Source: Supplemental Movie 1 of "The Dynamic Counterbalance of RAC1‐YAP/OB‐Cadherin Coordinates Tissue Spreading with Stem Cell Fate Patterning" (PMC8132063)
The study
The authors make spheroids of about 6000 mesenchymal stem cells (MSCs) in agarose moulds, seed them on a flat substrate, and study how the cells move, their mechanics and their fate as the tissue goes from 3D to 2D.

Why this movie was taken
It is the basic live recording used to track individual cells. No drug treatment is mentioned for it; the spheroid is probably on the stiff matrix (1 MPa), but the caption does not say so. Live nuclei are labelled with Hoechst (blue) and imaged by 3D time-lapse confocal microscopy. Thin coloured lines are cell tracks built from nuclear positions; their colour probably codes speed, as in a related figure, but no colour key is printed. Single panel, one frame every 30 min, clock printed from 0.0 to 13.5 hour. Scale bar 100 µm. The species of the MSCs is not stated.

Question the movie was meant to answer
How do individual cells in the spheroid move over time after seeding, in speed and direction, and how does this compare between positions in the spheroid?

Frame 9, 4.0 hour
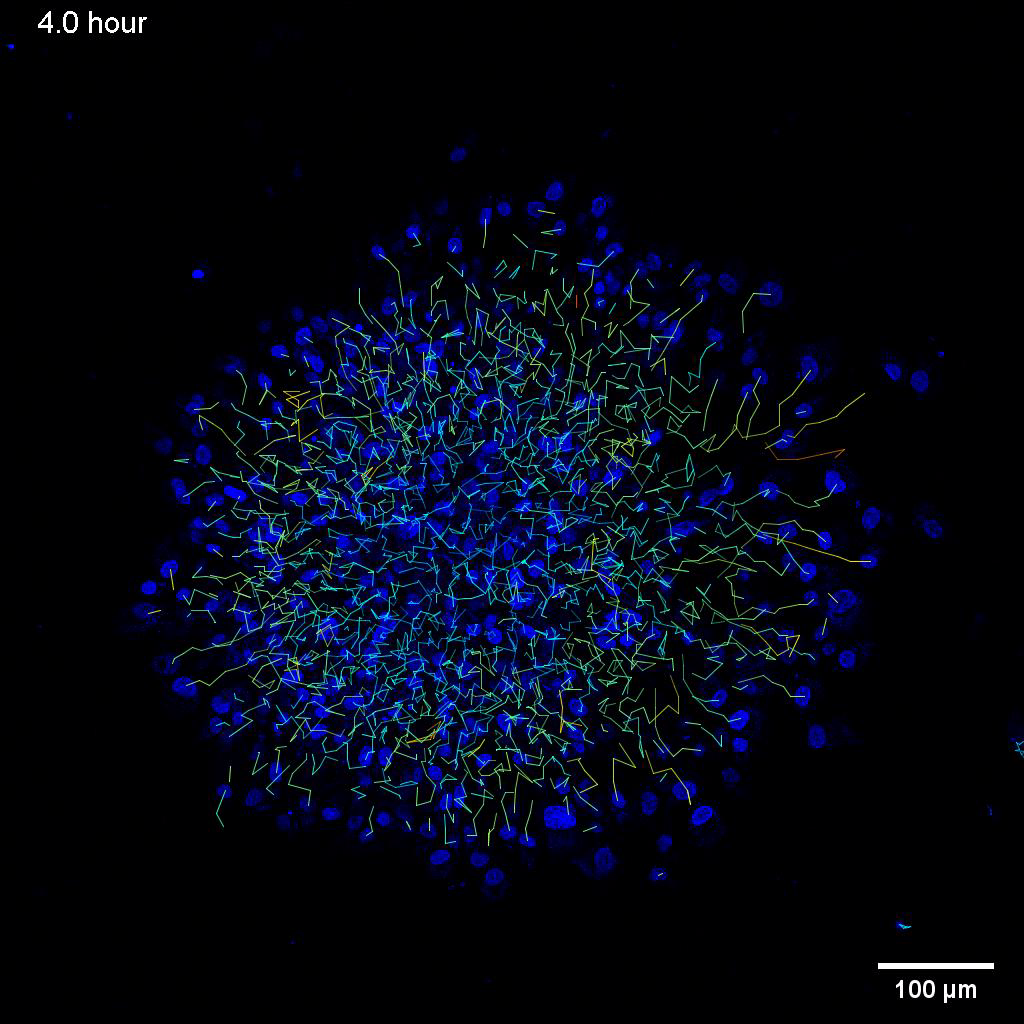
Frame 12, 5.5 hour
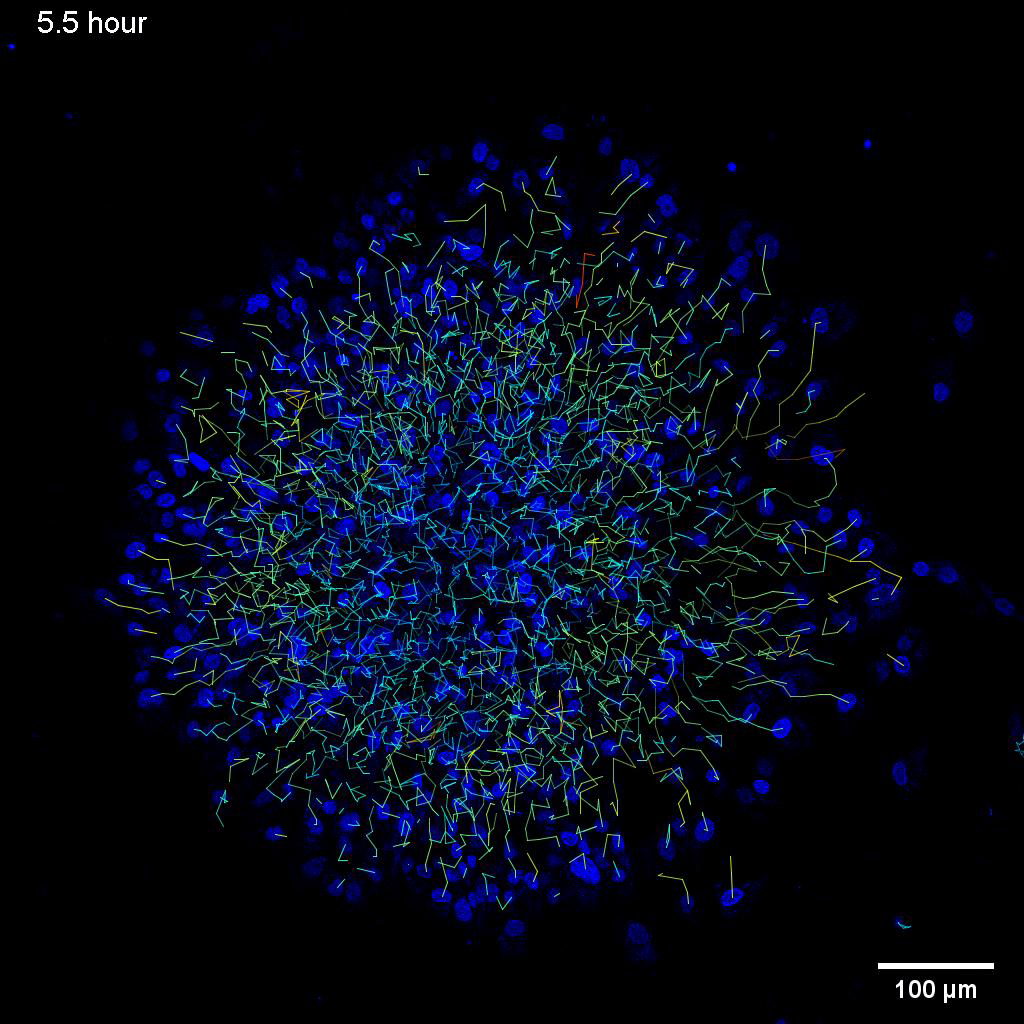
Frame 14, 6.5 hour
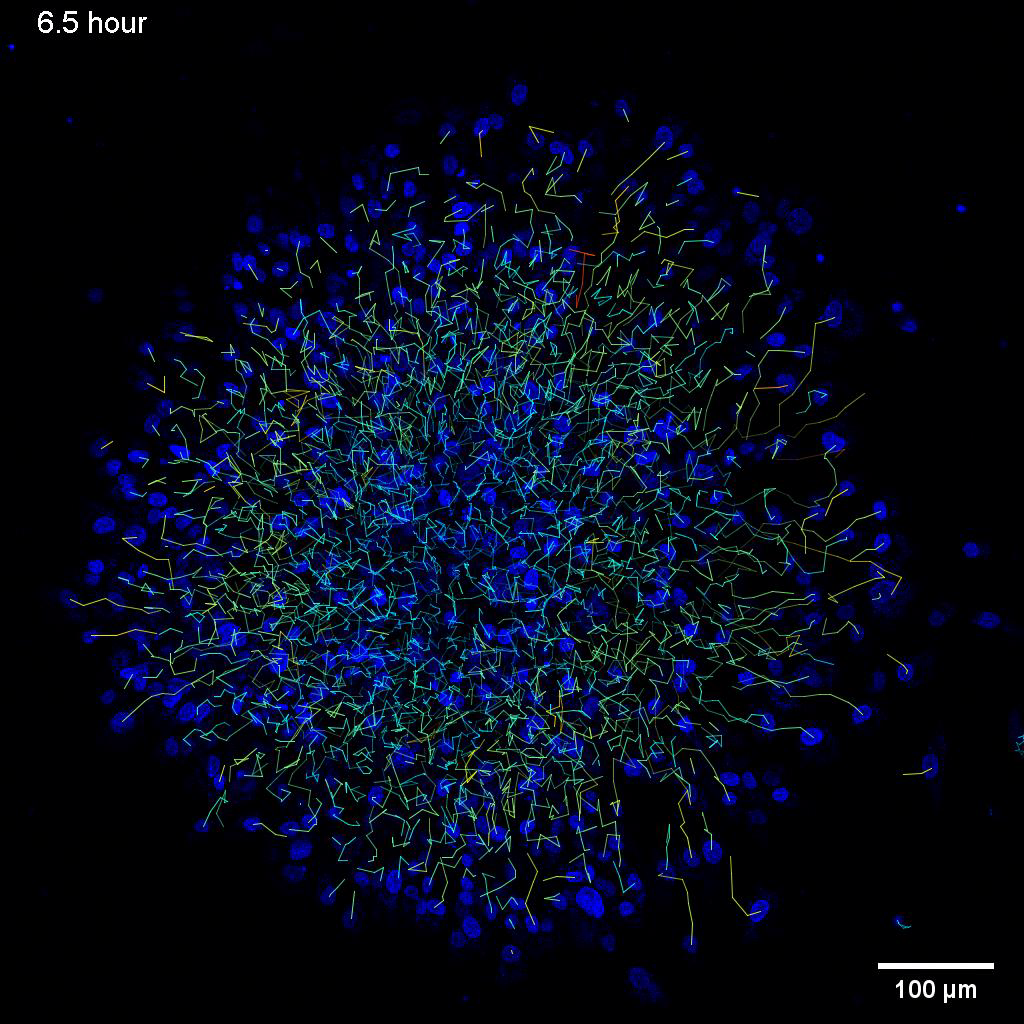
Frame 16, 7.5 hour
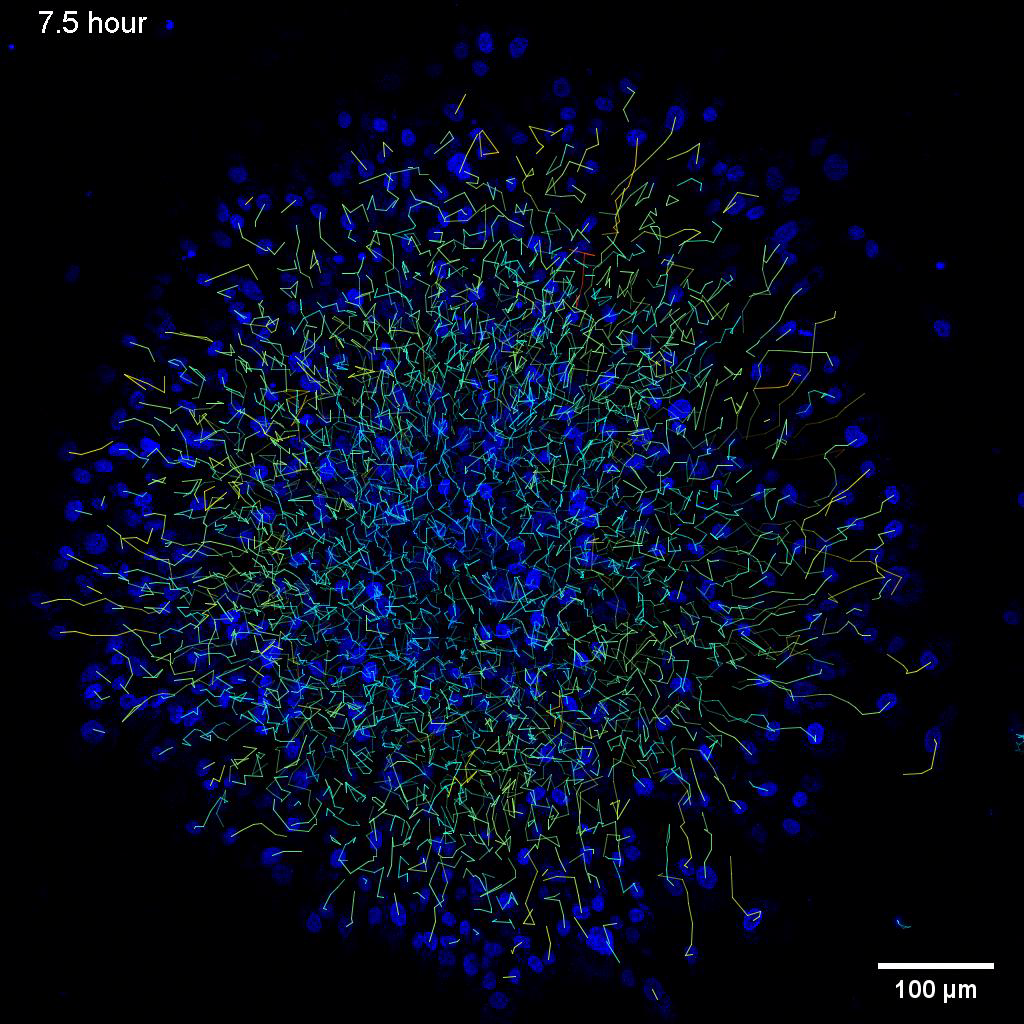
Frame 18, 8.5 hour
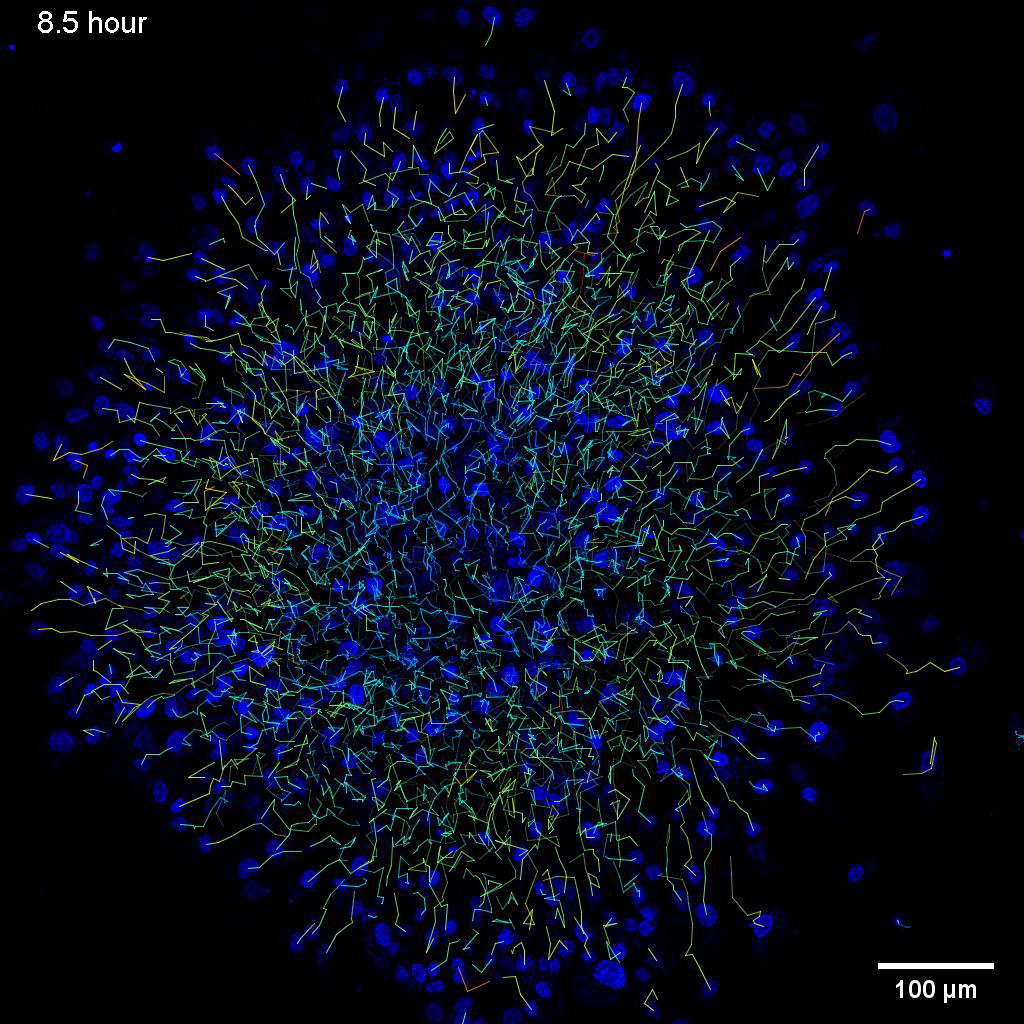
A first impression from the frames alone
Core cells become quieter as the core becomes less crowded. Seen: visible core nuclei fall by more than a third, yet their half-hour displacement drops from about 5 µm to about 2 µm and the quiet zone widens. Known: in crowded epithelia, lower density usually goes with more motion. Inference: caging alone does not explain the arrest; core cells may settle and strengthen adhesion, lack a polarity cue, be under isotropic tension from the outward-pulling rim, deposit matrix, or be the remainder after mobile cells have left. Loss of dim nuclei from the imaged plane could exaggerate the thinning.

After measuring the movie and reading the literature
Visible centre nuclei slow as the mound thins
In one recording of a flattening ball of stem cells, the nuclei visible in the centre become fewer and move less, but much of the slowing comes before 4 hours, is shared by nuclei farther out, and is not seen after that time in the authors' own tracks, so a true arrest of the centre is not shown.

Two decisive tests cannot be run here: following the same cells in depth, and checking a second spheroid. There is one movie of one spheroid, so what follows is about the nuclei visible in it.

What went against the finding comes first. The authors' own tracks, read from newly drawn line segments, show no significant trend in core step from frame 9 onward for any of three centres. When I accept only unambiguous links between nuclei of similar appearance, the core median falls from 3.9 µm in the first eight intervals to 2.9 by intervals 9-13, and then only to 2.4 by the end. The stated fall from about 5 to about 2 µm within frames 9-28 is therefore overstated. Nor is slowing special to the core: steps fall from 9.1 to 5.3 µm at 100-200 µm, and tissue strain falls more than two-fold. Local density has no steady relation to step size in the core.

What stands: visible nuclei within 100 µm fall from 57 to 39 between frames 9 and 28, track steps there fall by about a third, and visible core nuclei do move less. Taking all links, the median goes from 5.8 to 2.7 µm over the whole movie. Block matching and image correlation agree; drift and thinning do not explain it.

Following the same nuclei, 29 of 42 that stay in the core from frame 9 slow, by about 10% on average (sign p=0.02, Wilcoxon p=0.11). Over the whole movie 17 of 22 long core chains slow, but so do 36 of 51 outside. From frame 9, outside chains do not slow (108 of 206), which leaves room for a small core-specific effect. Leavers are faster than stayers (13 vs 28 nuclei from frame 5; 7 vs 20 from frame 9), partly by definition, and only one leaver is found from frame 17.

I therefore favour decelerating outward flow plus a thinning, less mobile visible remainder, with modest individual slowing. Adhesion, tension, death and depth remain untested causes. The centre is still dark and compact at 24 h in Fig S1, so real 3D crowding may persist.

The paper reports a slow, random centre pooled over time; I found no core speed or density against time. The nearest known result is PMC12442610, slowing of cancer spheroids as they become a monolayer. Little is left as new.

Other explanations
1. Core cells settle as adhesion or junctions mature. About 18%. For: 29 of 42 core chains slow after frame 9 while 108 of 206 outside chains do not differ from chance; OB-cadherin is high in the centre at 24 h. Against: effect about 10%, Wilcoxon p=0.11; integrin beta1 lowest in the centre; authors' core tracks do not slow. No perturbation; molecular images do not follow time.

2. Measurement as the main cause (wrong early links, fading, overlay, missed nuclei). About 14%. For: strict links cut the window's fall to 2.9 to 2.4 µm; the image turns over fast early; brightness falls in core and rim. Against: block matching and correlation agree; thinning control is flat; drift is small.

3. Depth split: core cells near the substrate stop while overlying cells move. About 8%. For: late core segments on visible nuclei 2.8 µm (n=41), off them 5.1 (n=293), p=0.0004. Against: the rim shows a similar difference (5.1, n=244, vs 7.2, n=1458), so it may be selection of short steps; plane depth unknown.

4. Caging by crowding. Not supported as a simple account: visible nuclei and track steps fall and local density has no steady relation to step; late, denser spots are slightly slower (rho -0.17), the usual sign. Fig S1 shows the centre still dark and compact at 24 h, so 3D crowding may persist.

5. Rim tension, missing polarity cue, matrix: no data.

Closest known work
Nearest, PMC12442610 (opened by keyword passages): RAB5A-expressing breast cancer spheroids speed up early, then slow slowly but steadily as they become a 2D monolayer, with a core-to-front velocity gradient. Same: slowing during the 3D to 2D change. Differs: cancer cells, small spheroids, speed averaged. Left as new: only that visible core nuclei of one MSC spheroid slow while their number falls.

PMC9818602 (opened by keyword passages): jammed astrocytes and unjammed glioblastoma cells, mostly independent of density. Same: low motion need not need high density. Differs: flat cultures.

PMC11285874 (opened by keyword passages): basal and bulk motions of an aggregate measured separately and found to differ under confinement. Same: depth matters. Differs: micropatterned confinement.

PMC8564056 (abstract only): coexisting solid-, fluid- and gas-like phases in invading spheroids.

PMC8132063 (source, opened): slow random centre, pooled over time.

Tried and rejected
Stage drift: fitted and removed, little change. Chance links: rotated null. Wrong links: strict-link test reduces the effect strongly. Density-dependent linking: 50% thinning control flat. Overlay: masked; coverage 0.69 at frame 13 and 0.62 at frame 28 while correlation rises, though some contribution is possible. Segments classed by both ends on nuclei dropped because this favours short steps; the midpoint test shows a similar difference at the rim, so it is not proof of a depth split. Track segments as a full census rejected: still cells draw no new line. Three centres tried. Fading: bright-quartile amplitude 95 to 81 in the core, 90 to 57 in the outermost nuclei, so not core-specific, but dim nuclei may be missed. Searches for adhesion-driven slowing and low-density arrest gave nothing closer.

